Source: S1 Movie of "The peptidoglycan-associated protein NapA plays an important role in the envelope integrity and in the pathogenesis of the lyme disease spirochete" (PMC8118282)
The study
The authors examine NapA, a B. burgdorferi protein, and the bacterium's peptidoglycan (cell wall). Part of the work tests how human neutrophil-like cells respond to peptidoglycan preparations in a microfluidic device with two opposing reservoirs.

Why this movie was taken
It is a control run with fMLP (10 nM), used as the positive control stimulus; no bacterial material is added. The cells are HL-60 cells differentiated with DMSO (dHL-60), stained with Hoechst (blue, nuclei), overlaid on a grey transmitted-light image. Cells are loaded in the central vertical chamber. Ladder-like migration channels (10 µm wide and tall) join it to the reservoirs, labelled Media (left) and fMLP (right). Kept at 37°C, 5% CO2, 10x objective; one image every 2 min for 5 h. No clock is printed. The scale bar is unlabelled; the paper's still image of the device uses 500 µm.

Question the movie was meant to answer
Do the cells leave the central chamber, and if so when, in which direction and along what paths?

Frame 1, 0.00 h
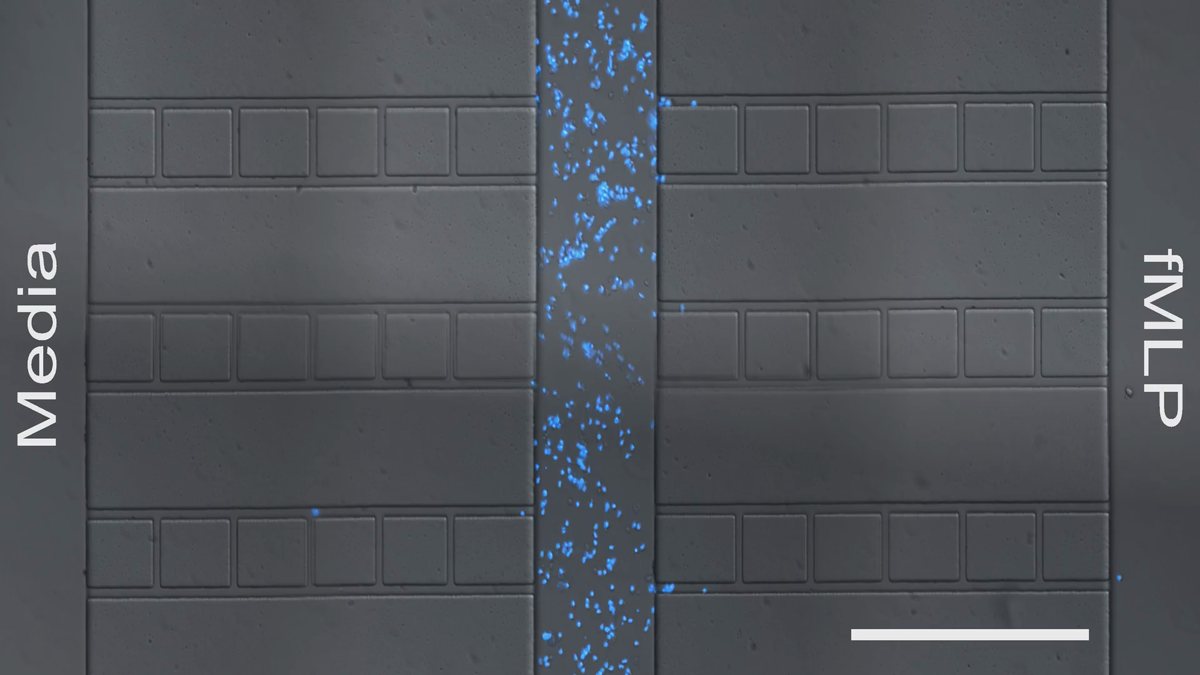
The cells are dHL-60s, a human promyelocytic line pushed by DMSO toward a neutrophil-like state, in which they express formyl peptide receptors. In neutrophils, fMLP, a mimic of bacterial N-formylated peptides, binds the Gi-coupled receptor FPR1. Cells compare receptor occupancy across their bodies, build Rac-driven actin at the side with more ligand and contract the rear with RhoA and myosin. Here fMLP should diffuse from its reservoir through the ladders, giving a gradient toward the central chamber, while the media side offers the same paths without attractant. The 10 µm channels confine cells roughly to their own width, and the rungs add turns and choices. The run therefore tests whether these cells can sense and follow a known chemoattractant.

At the start, nearly all Hoechst-stained nuclei lie in the central chamber, singly or in clumps, with no obvious crowding toward the fMLP wall. A few cells already occupy channel mouths on the fMLP side, but one sits well along a media-side channel and another lies in the fMLP reservoir. Loading flow probably carried at least some of these; early migration is possible at the mouths, and one frame cannot separate the two. Hoechst reports position, not the leading edge, so polarity is not yet readable.

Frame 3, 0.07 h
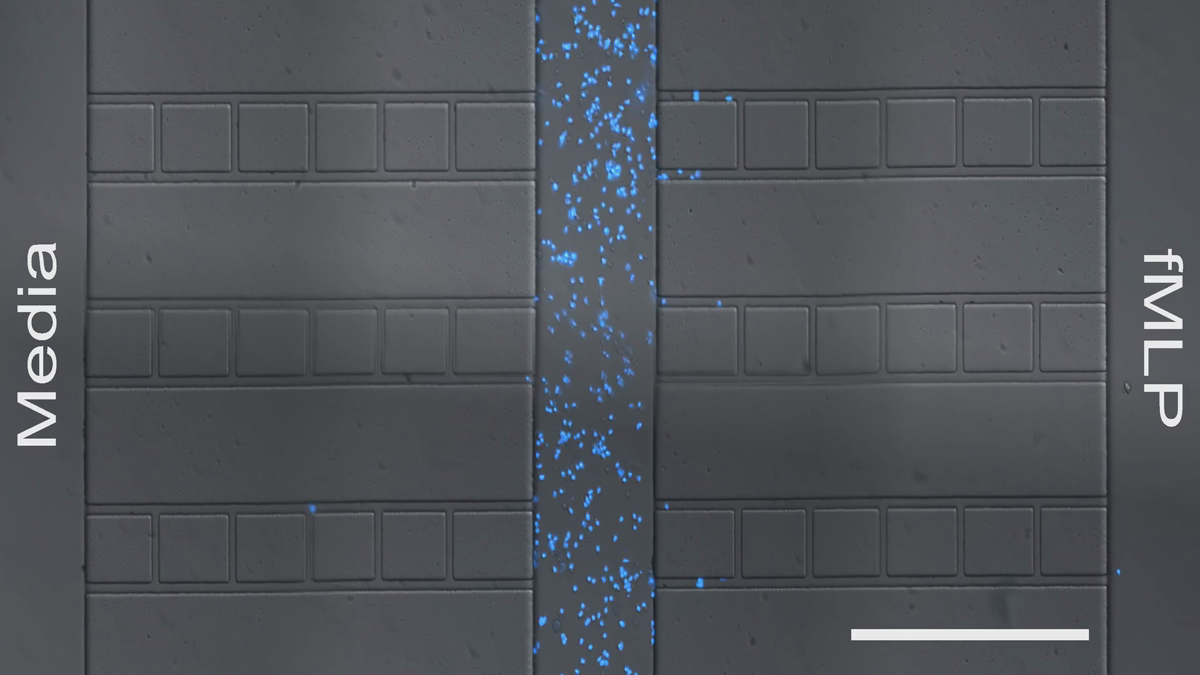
The dHL-60s are now migrating directionally toward fMLP, so enough attractant has probably already reached the chamber's edge to bias them. Nuclei in the fMLP-side ladders advance at both 2-min steps, with leaders in the upper and middle ladders gaining roughly 75 µm in 4 min if the bar is 500 µm. That is near 19 µm/min, fast but plausible for amoeboid neutrophil-like cells in tight channels. More cells follow, several in file along the upper ladder's lower rail; the leaders are still short of the first rungs.

The media-side cell deep in its channel and the cell in the fMLP reservoir stay put, so they were probably carried there during loading. Their stillness argues against a device-wide flow, though not against local flow. Only an isolated nucleus edges into a media-side mouth. Within the chamber, cells rearrange and some clumps loosen, suggesting general motility as well, but most have not left.

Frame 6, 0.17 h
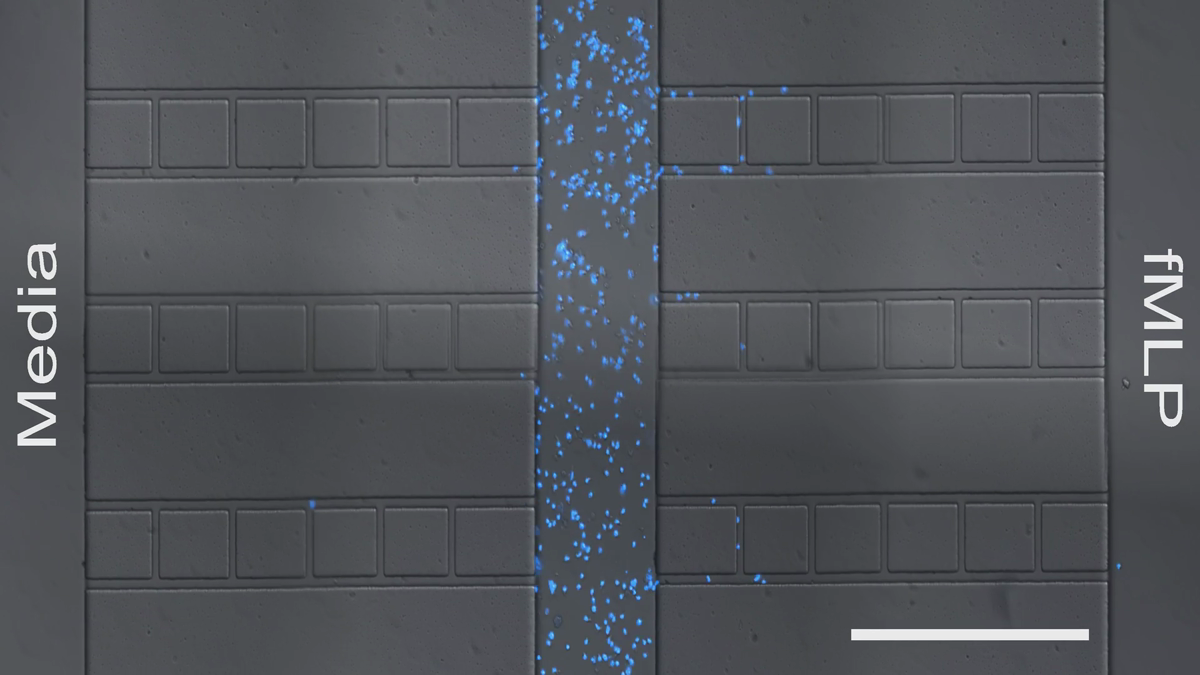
The dHL-60s now face their first path choice, and they split: some keep to the rail toward fMLP while others turn into the first rung, which runs across the expected gradient. The leading nucleus in the middle ladder turns into the rung and travels along it without gaining on the source. In the bottom ladder, nuclei climb from the lower rail into the rung while others pass the junction. The top ladder also fills its rung, and its leader continues beyond it at about 25 µm/min.

A turning cell probably extends competing actin-rich protrusions into both openings and retracts one; the concentration difference between branches may be small here. Hoechst cannot show this.

Recruitment continues: nuclei in the fMLP-side ladders roughly double in 6 min, while the media side gains only a straggler or two at its mouths. This strengthens the case for chemotaxis over random spread. The deep media-side and fMLP-reservoir cells remain still, and most of the population is still in the chamber.

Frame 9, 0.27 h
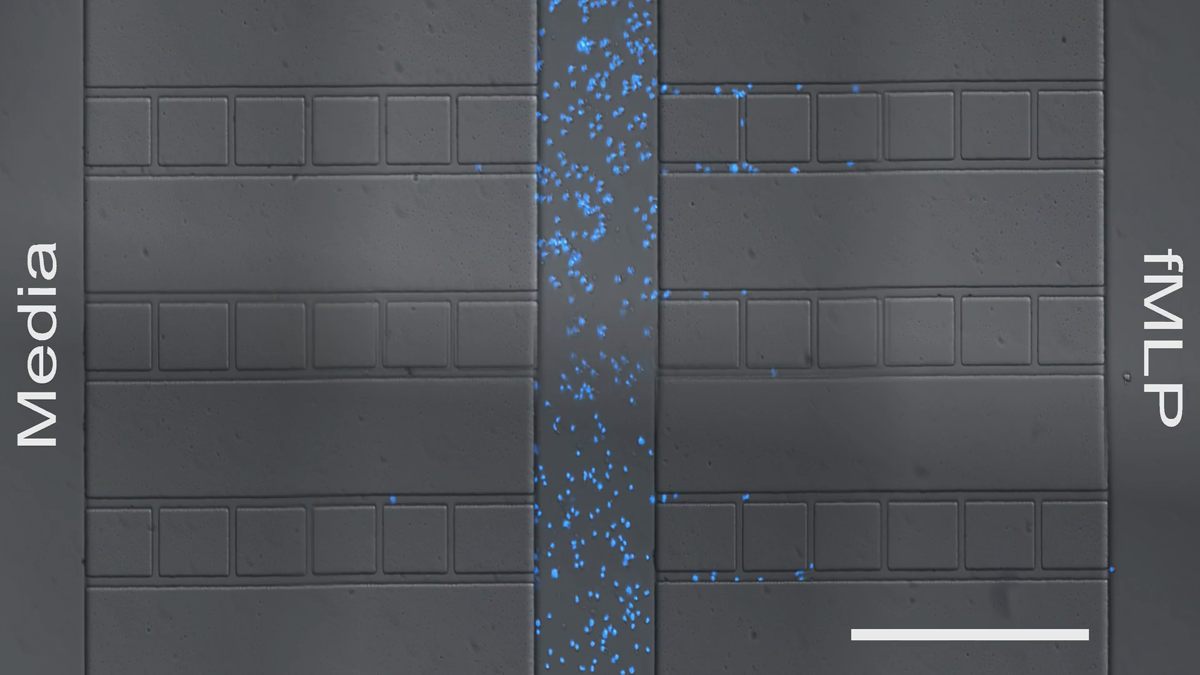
The dHL-60s that took the first rung are turning back toward fMLP, so the detour did not erase their directional bias. The middle-ladder leader crosses its rung, reaches the lower rail and moves toward the source, and a rung cell in the bottom ladder emerges onto the upper rail. Probably they repolarize at each junction as one protrusion outcompetes another. In the top ladder, leaders on both rails advance at a steady 25-29 µm/min (500 µm bar), while followers bunch at the ends of the first rung. A bottom-ladder cell is already entering the second rung.

On the media side, one cell crawls away from fMLP at about 13 µm/min, so the bias is strong but not absolute. The deep media-side cell is no longer still: between the last two frames it shifts about 170 µm toward the chamber. That is too fast for ordinary crawling, so it was probably displaced by local flow; the fMLP-side leaders show no matching jump. The chamber still holds most of the population.

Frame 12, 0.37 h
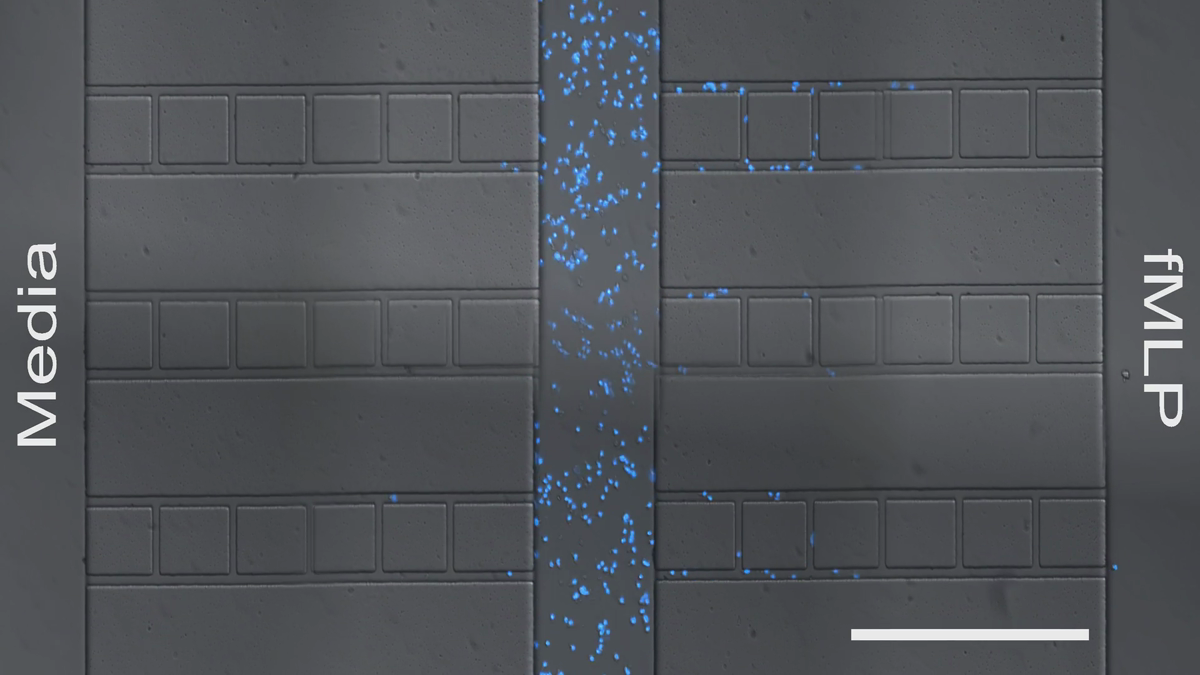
The dHL-60s keep converting a branching route into net travel toward fMLP. The furthest nucleus, on the upper rail of the top ladder, is now past the third rung and over halfway to the reservoir. It and the middle ladder's lower-rail leader both average about 20 µm/min (500 µm bar). Choices still differ: the top ladder's lower-rail leader appears to cross the third rung and join the upper rail, while the middle ladder's upper-rail leader passes its first rung without turning. In the bottom ladder, the cell at the second rung stalls for several minutes before climbing, perhaps while competing protrusions are resolved.

The media-side cell that had crawled away from fMLP reverses and returns about 55 µm toward the chamber, probably a failed excursion, though a chance turn would look the same. Two more cells enter media-side mouths. Recruitment toward fMLP is strongest in the top ladder, where cells were dense nearby; the chamber remains full.

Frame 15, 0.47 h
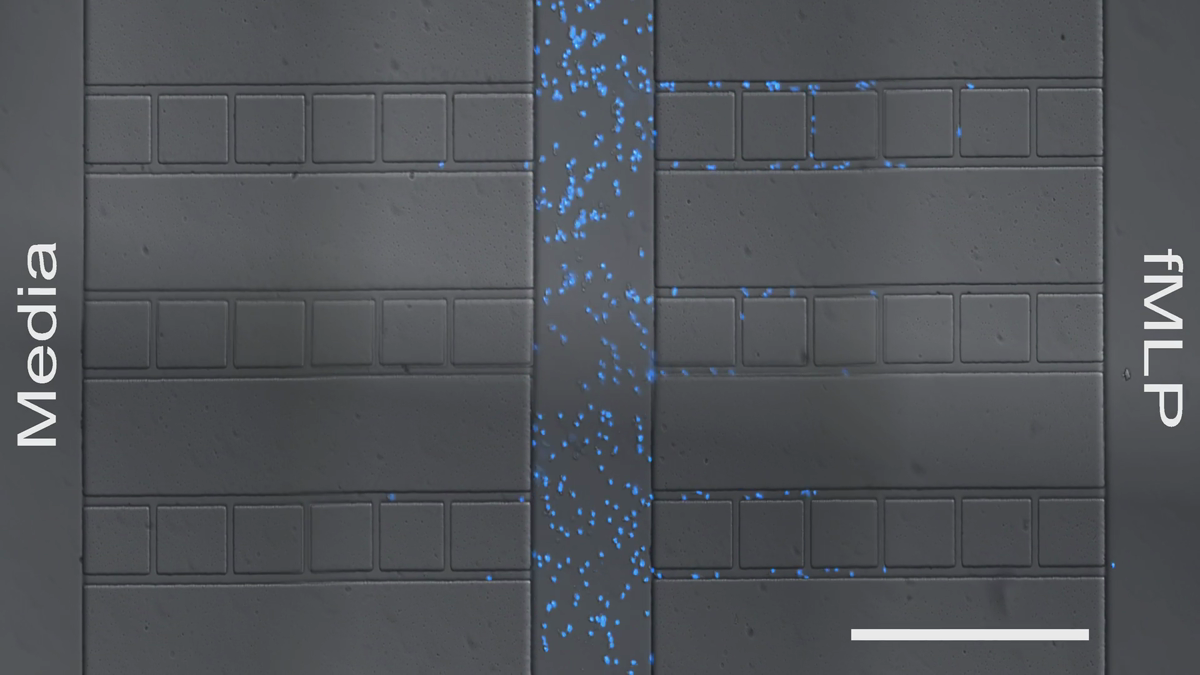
The dHL-60s are extending their advance toward fMLP, and each cell still resolves its own route. Of the two upper-rail leaders in the top ladder, one passes the fourth rung at about 20 µm/min (500 µm bar) while its close companion turns into it, so following a neighbour does not fix the choice. The middle ladder's upper-rail leader keeps a similar pace. Its lower-rail leader, however, hesitates for several minutes just past the second rung before resuming, perhaps while a new front consolidates. The bottom-ladder cell that stalled at its second rung has completed the climb.

Recruitment broadens: several cells now file along the middle ladder's lower rail, previously almost empty. Probably fMLP continues to draw chamber cells in. A relay through secreted LTB4, known in neutrophils, could contribute but is untested here.

On the media side, one cell crawls about 130 µm away from fMLP, slowing as it goes; another advances, then partly reverses. Only about five nuclei lie in those channels, against dozens opposite.

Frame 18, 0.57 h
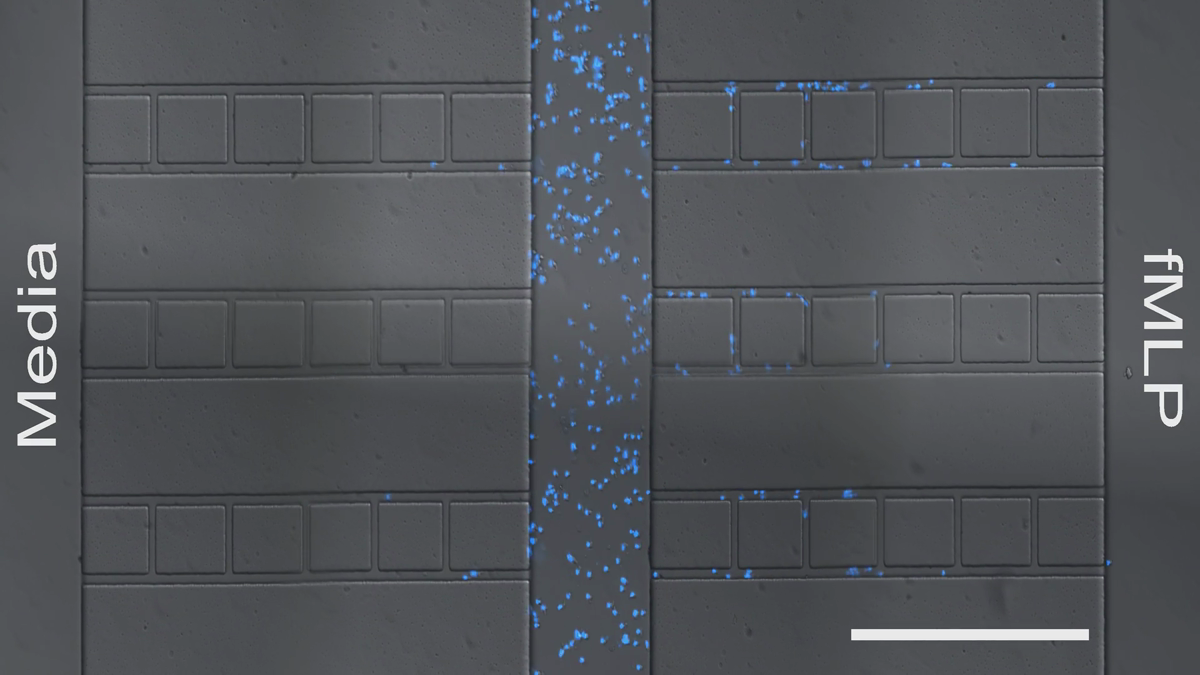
The dHL-60s continue up the expected fMLP gradient, and the top ladder's upper-rail leader is now past the last rung, about 110 µm from the reservoir (500 µm bar). It covered roughly 170 µm in 6 min, near 29 µm/min, with no sign of slowing. Its former companion crossed the fourth rung, reached the lower rail and headed toward fMLP again at almost 20 µm/min, so the detour mainly cost it distance.

In the middle ladder, the upper-rail leader lingers at the third rung, then turns into it, while a follower reaches the same junction. The lower-rail leader passes that rung at a slower 14 µm/min. Followers bunch on the top ladder's upper rail beside the second rung, probably where merging cells crowd a one-cell-wide path.

On the media side, two cells remain nearly stationary, but others advance, two of them close together. Excursions away from fMLP therefore persist, though only about five cells occupy those channels.

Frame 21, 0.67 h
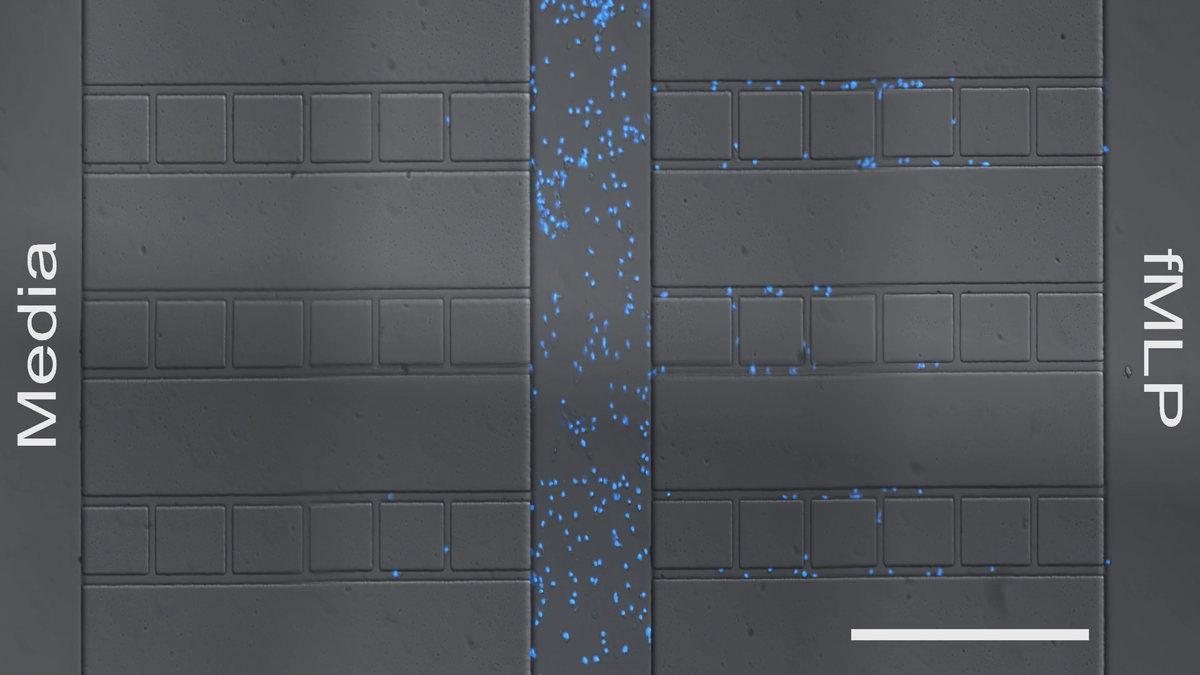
The first dHL-60s have reached the fMLP reservoir, completing the path up the expected gradient about 40 min into the movie. The top ladder's upper-rail leader arrives at the opening by 0.63 h and is still there 2 min later. Its former companion, delayed by the fourth-rung detour, averages about 33 µm/min (500 µm bar) and reaches the reservoir edge one frame later. The leader's pause may reflect loss of a directional cue, since fMLP should be nearly uniform there, but one step cannot establish this.

Behind them, the crowd on the top ladder's upper rail advances and splits at the third rung. In the middle ladder, the rung-crossing cell joins the lower-rail leader. The bottom-ladder leader advances near 17 µm/min.

On the media side, one pair separates at the first rung: one cell climbs while the other continues away from fMLP at about 25 µm/min. So motility there can match that of fMLP-side cells; the population's bias lies mainly in direction. Another cell apparently returns to the chamber, leaving about four.

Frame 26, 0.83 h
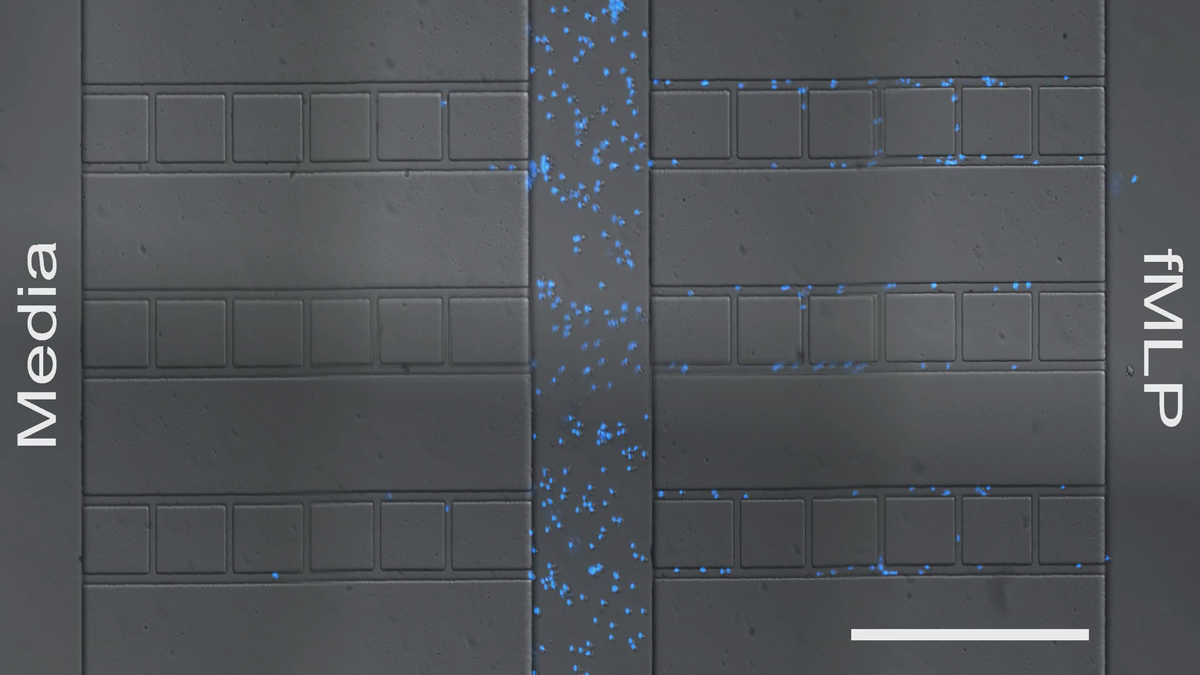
The leading dHL-60s have crossed from the ladders into the fMLP reservoir, where directed advance gives way to local movement. One nucleus moves off the top ladder's opening, then shifts only about 25 µm back and forth over 6 min, and a second looks defocused nearby. This fits the proposed loss of a directional cue, though leaving the confining channel could also slow net travel.

Behind them, followers fill the third and fourth rungs of the top ladder. The middle ladder's upper-rail front reaches the last rung at up to 40 µm/min (500 µm bar), if a rung-crosser has not swapped the lead. The bottom-ladder leader climbs the last rung.

The media-side runner continues away from fMLP at a steady 26 µm/min; its former partner stalls near the rung's end. Chamber cells also gather at the top ladder's media-side mouth, and two or three enter. Neighbour-derived attractants, adhesion or weak flow could explain this; it tempers the bias, but fMLP-side cells still far outnumber them.

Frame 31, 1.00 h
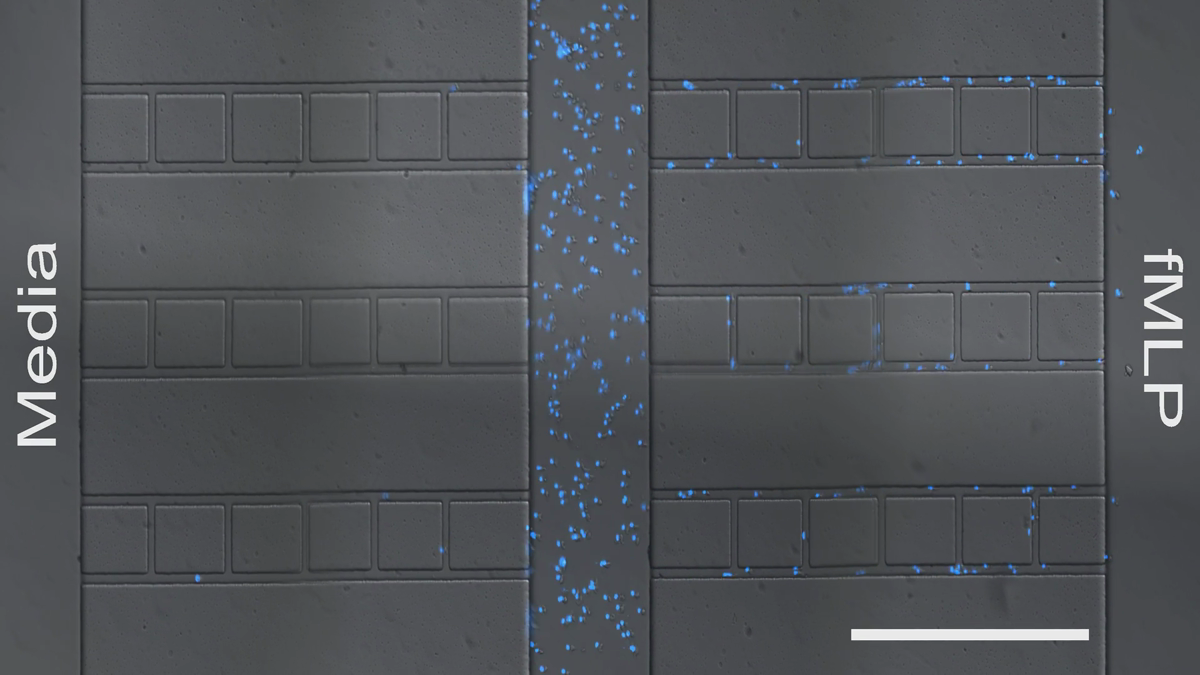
All three ladders now deliver dHL-60s into the fMLP reservoir, so completing the climb is a general response rather than a feat of the top ladder's first cells. The middle ladder's leader sprints at nearly 40 µm/min (500 µm bar) to its opening by 0.90 h, and bottom-ladder cells emerge about then. About six or seven nuclei now sit at or beyond the openings, most close to the wall, which again fits a weakened directional cue outside the channels.

Followers in the top ladder clear the crowded fourth rung and spread along both rails toward fMLP; in the middle ladder, several now enter the third rung.

On the media side, the cells that entered the top ladder withdraw to its mouth, and the nearby clump stays against the chamber wall, arguing against sustained attraction that way. The runner keeps about 22 µm/min for 8 min, then halts mid-rail without meeting a junction; its former partner backs down the rung. Without a gradient, their polarity probably persists for a while, then fails or reverses.

